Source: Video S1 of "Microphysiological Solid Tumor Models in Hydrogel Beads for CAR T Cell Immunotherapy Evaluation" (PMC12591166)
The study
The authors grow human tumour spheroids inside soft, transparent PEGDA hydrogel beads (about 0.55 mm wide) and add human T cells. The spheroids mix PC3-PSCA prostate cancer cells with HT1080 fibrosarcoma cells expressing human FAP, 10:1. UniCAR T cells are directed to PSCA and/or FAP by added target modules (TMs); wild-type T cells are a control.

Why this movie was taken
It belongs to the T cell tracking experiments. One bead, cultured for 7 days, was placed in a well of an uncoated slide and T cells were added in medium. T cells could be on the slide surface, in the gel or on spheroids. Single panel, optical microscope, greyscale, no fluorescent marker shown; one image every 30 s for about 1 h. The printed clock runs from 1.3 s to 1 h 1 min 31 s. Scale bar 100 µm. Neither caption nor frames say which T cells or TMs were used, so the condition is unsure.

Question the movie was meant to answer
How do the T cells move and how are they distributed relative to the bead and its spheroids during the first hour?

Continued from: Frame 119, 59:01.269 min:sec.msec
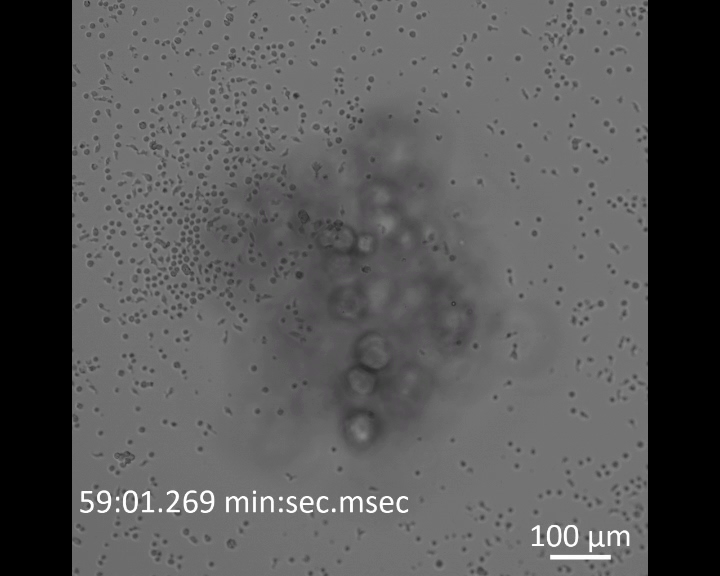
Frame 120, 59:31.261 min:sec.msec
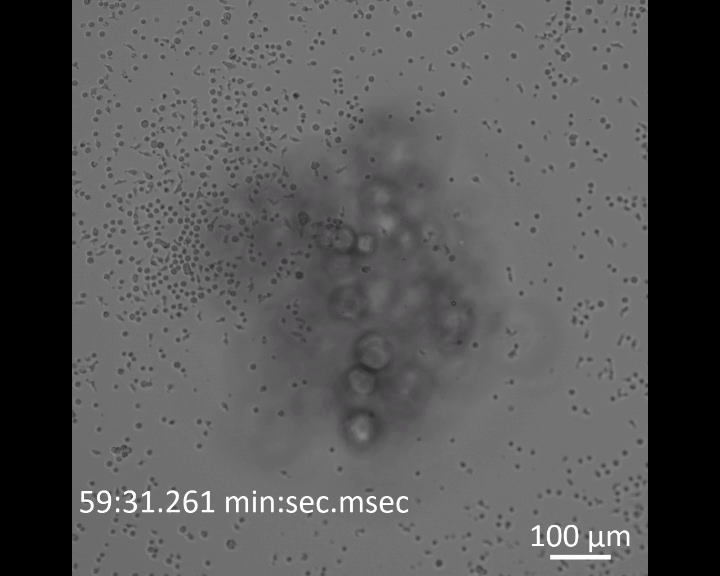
Loose T cells are still carried by a current that moves taller bodies faster. Outside the bead's lee, the granular clump advances about 13 µm in 30 s (roughly 25 µm/min), larger round cells beside it 8-9 µm and small ones about 5 µm, all in a similar direction. This supports the idea that a tall clump reaches faster fluid; weaker contact with the slide could add to it. The clump also turns and rearranges as it closes on a slower round cell, so it rolls rather than crawls. Nearer the bead most round cells move only 1-3 µm, and the attached large cell stays fixed.

Elongated and forked cells change outline with little travel: fronts shorten, bend or re-form within 30 s. Continuous remodelling of a polarised cell explains this best, since turning alone would not make the same bodies fork and straighten.

The polarised cell over the sharp spheroid pair shortens within the rim, and the larger cells there shift at most a micrometre or two. Expected drift is only about 2 µm in 30 s, so this does not test binding. Spheroids keep their outlines.

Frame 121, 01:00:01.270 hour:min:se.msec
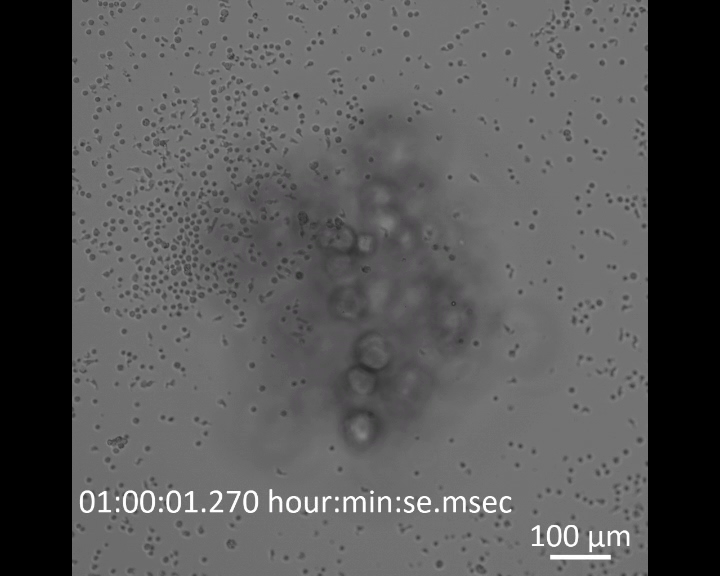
Polarised T cells are crawling among round ones that stay nearly still. Just beyond the lowest sharp spheroid, two irregular, elongated bodies change outline and travel about 5-8 µm in 30 s (10-16 µm/min), while round cells close by shift only 1-2 µm. That speed matches known T cell crawling, and flow alone should move such close neighbours more alike. On the flank opposite the crowd, rods bend, fork and straighten between the two frames.

The polarised cell overlying the sharp spheroid pair also stretches again and shifts about 8 µm, inward from the rim, as seen in projection. It crosses the line between the two lobes, which can account for their boundary looking less distinct. Whether it lies on, in or beneath the tumour cannot be told.

Farther out, flow still dominates: the granular clump advances about 16 µm and rearranges its cells, so it keeps rolling.

The larger cells at the spheroid rim regroup more tightly, by a few micrometres. Neither binding nor tumour damage is established.

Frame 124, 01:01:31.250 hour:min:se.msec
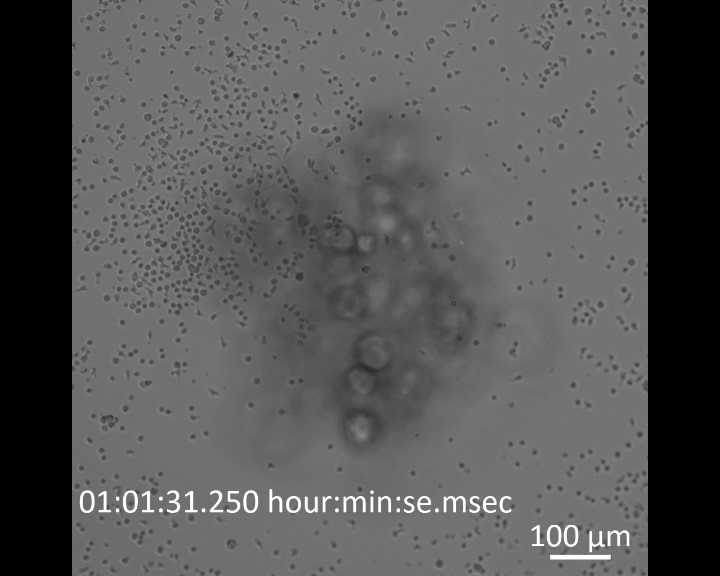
The hour ends with drift setting the overall distribution and a crawling minority moving within it. About a quarter of the cells are polarised, and they still leave round neighbours at about 4 µm/min, twice the scatter among round cells. On the flank opposite the crowd, one irregular body shifts roughly 10 µm and another about 5 µm in a different direction, while round cells nearby move only 1-2 µm; a shared current explains that divergence poorly. The case is weaker for one body beyond the lowest sharp spheroid, which travels about 20 µm (13 µm/min) roughly along the stream around the bead, where a round pair moves as far. The rolling clump advances nearly 40 µm (25 µm/min).

The polarised cell over the sharp spheroid pair can no longer be made out clearly, so it may have rounded, moved or left focus. The larger cells at the rim shift by only a few micrometres, about what drift would give, so attachment is not shown.

Spheroids keep their outlines. T cells are concentrated beside the bead, not at tumour, with no visible killing.

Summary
Tumour cells had formed compact colonies inside a soft bead, and the small cells, presumably mostly T cells, reached its surroundings by sinking and drifting. At 1.3 s they were spread fairly evenly. Over the first minutes, ringed, out-of-focus cells became sharp and dark almost in place, while neighbours drifted together and the bead tilted or rolled before nearly coming to rest. Landing, more than sideways drift, built a crowd on one flank by 11 min; arrivals ended by about 27-35 min, and a slow stream along the flank then packed it. From about 3.5-6 min, cells also polarised on the slide: elongated cells rose from about 11% to 27% by 11 min, then stayed near a quarter. They repeatedly bent, forked and rounded up, and strayed from round neighbours at about 4 µm/min, twice the scatter among round cells. Larger cells overlapped the rim of one spheroid pair from about 39 min, left it by 51 min and returned by 55 min. Between 51 and 56 min one polarised cell crawled to the same pair at about 7 µm/min and came to overlie it. Spheroids showed no visible damage.

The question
Mostly answered. Distribution: T cells began evenly spread (1.3 s), accumulated on one flank outside the bead (11 min) and remained concentrated beside it, not at tumour (1 h 1.5 min). Movement: round cells and clumps drifted passively, at up to 25 µm/min in the open and 3-4 µm/min in the bead's shelter, while about a quarter of the cells were polarised and many of these crawled slowly. Crawling had no consistent direction toward the bead, although one cell did reach a spheroid. The movie cannot separate cells in the gel from cells beneath or on it, and shows no clear entry, chemotaxis, stable engagement or killing. With the T cell type and TM unknown, none of this can be assigned to UniCAR targeting.

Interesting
1. One side of the bead collects cells. Local T cell dose could therefore depend on settling and flow, and mimic recruitment. In the paper's second movie a crowd also builds on one side of its bead. I am fairly sure of the collection, less of why landing favours that flank. Test with tracer beads, an empty gel bead and a sealed, temperature-stabilised well.

2. T cells polarise within minutes of landing on an uncoated slide, yet most polarised cells barely outrun the drift. Poor adhesion could limit them, so crawling in the gel may be faster or slower. Confidence in active shape change is high, in net crawling moderate to high. Test by labelling T cells and actin, blocking actin with latrunculin, and comparing coated with uncoated slides.

3. Larger cells drift beneath the near flank and gather, leave and regather at one spheroid rim, where a polarised cell also arrives. The larger cells could be activated T cells or shed tumour cells, held by adhesion or simply in still fluid. The movement is fairly certain, but identity and binding are not. Test with separate T cell and tumour labels, confocal depth imaging, and gentle washing with and without TM.

